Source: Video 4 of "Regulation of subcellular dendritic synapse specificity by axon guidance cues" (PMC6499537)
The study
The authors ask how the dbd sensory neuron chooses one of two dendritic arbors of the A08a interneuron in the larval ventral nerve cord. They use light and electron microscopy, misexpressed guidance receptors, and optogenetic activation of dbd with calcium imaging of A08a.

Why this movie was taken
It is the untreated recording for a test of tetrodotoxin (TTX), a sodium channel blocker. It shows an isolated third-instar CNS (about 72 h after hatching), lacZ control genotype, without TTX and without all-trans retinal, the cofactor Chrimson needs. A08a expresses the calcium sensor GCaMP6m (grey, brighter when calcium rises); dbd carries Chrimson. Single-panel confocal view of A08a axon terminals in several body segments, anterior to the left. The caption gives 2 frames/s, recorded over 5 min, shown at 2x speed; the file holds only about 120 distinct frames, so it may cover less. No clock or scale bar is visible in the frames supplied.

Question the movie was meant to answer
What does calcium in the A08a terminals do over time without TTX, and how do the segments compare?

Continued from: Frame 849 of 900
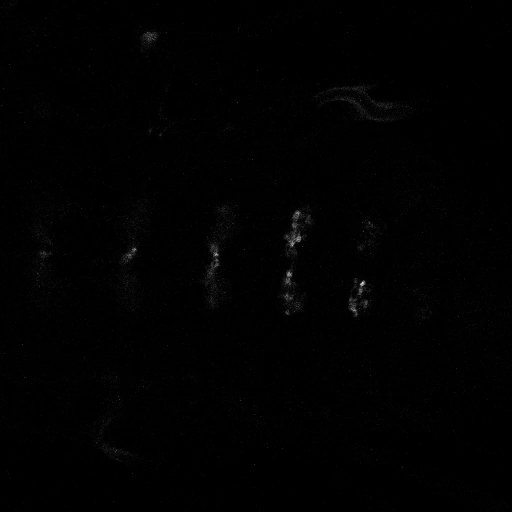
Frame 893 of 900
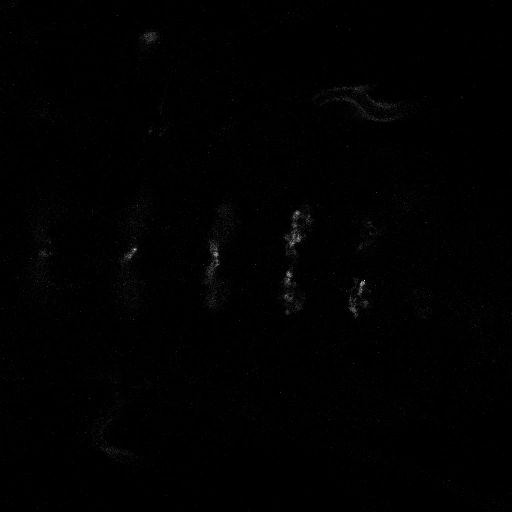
The fifth wave is in its plateau as the recording nears its end, with A08a terminals from the first to the fifth visible segment held in their recruited state. For about three seconds, if playback timing holds, GCaMP6m stays nearly level in the fourth on both sides and rises only slightly along the third's central varicosities, so continuing spikes probably still sustain calcium entry there. The fifth declines by less than a fifth and has not switched off. The third, meanwhile, remains well below the level it reached when the fifth shut down in earlier waves, so this stretch does not test whether strong forward activity ends the posterior burst. The second and first show no clear change, and no sixth wave has begun.

Without TTX, then, A08a terminals show recurring calcium rises, staggered between segments from posterior to anterior. The isolated cord probably generates this rhythm without dbd drive. Whether it depends on sodium spikes is for the TTX recording to show.

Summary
In the intact larva, A08a interneurons receive dbd proprioceptive input and pass activity to axon terminals in each segment of the nerve cord. Here dbd has lost its sensory drive, and without retinal Chrimson should be ineffective, so central circuits probably drive the calcium rises. If the caption's rates hold, the file covers about 60 s. It opens as the third, second and first visible segments are about to empty, probably at the tail of an earlier wave. Five rounds of activity then begin in the posterior cord; the fifth segment fills at about 1, 10, 22, 39 and 52 s. In each, A08a terminals fill with calcium in the fifth, fourth, third, second and first segments in turn, within two to three seconds, with weaker changes in the first. The faint sixth leads by about a second where its onset is visible. Segments then stay active together for about 5 to 15 s before emptying, again from back to front, with the next wave's recruitment close behind. Spikes opening calcium channels probably sustain the plateaus, with pumps and buffers clearing calcium as firing eases. The fifth wave is still under way at the end.

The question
Without TTX, calcium in A08a terminals rises and falls repeatedly, staggered from posterior to anterior. The movie answers this clearly for the second to fifth visible segments. Frames 165, 353, 593 and 789 catch the fifth and fourth filling with the third low; frames 129 and 315 show the fourth emptying while the third and second are near their highest; frames 151, 339, 571 and 773 show posterior restarts. The first follows the same order with smaller changes, and the sixth is barely detectable and on one side only. Brightness cannot rank segments by calcium, because sensor expression and focal depth may differ. In the paper's TTX recording of the same control genotype, the terminals stay nearly flat for an equal stretch, so the rhythm probably needs sodium spikes, though that is a different preparation.

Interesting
First, the wait between waves varies from about 10 to 16 s, yet each handover hardly changes: the fourth segment follows the fifth by a little over half a second, and the low before refilling lasts about 2.4 s in the fourth, 1.9 s in the third and 1.3 s in the second every time. What varies is how long the segments stay active. The cord may use one mechanism to hold activity and another to end and restart it. I am moderately confident, since only five waves were seen at two samples per second. Longer, faster recordings, with warming or cooling of selected segments, could test it.

Second, left and right terminals of a segment brighten and dim together, including the dim side of the fifth, in proportion. Shared premotor drive could do this, but from other work single neurons of the type labelled by this driver end on both sides of the midline (PMC4559423), so part of the synchrony may be one axon seen twice. Labelling single A08a neurons, or imaging their cell bodies, could separate the two.

Third, the posterior cord restarts as the third segment is about half emptied, four times out of four, about half a second to a second after the fourth. The end of mid-cord activity may release the posterior rhythm generator, or one signal may do both; this movie cannot tell. A fixed posterior clock fits less well. Briefly activating or silencing mid-cord segments optogenetically should shift the next start if they are linked.

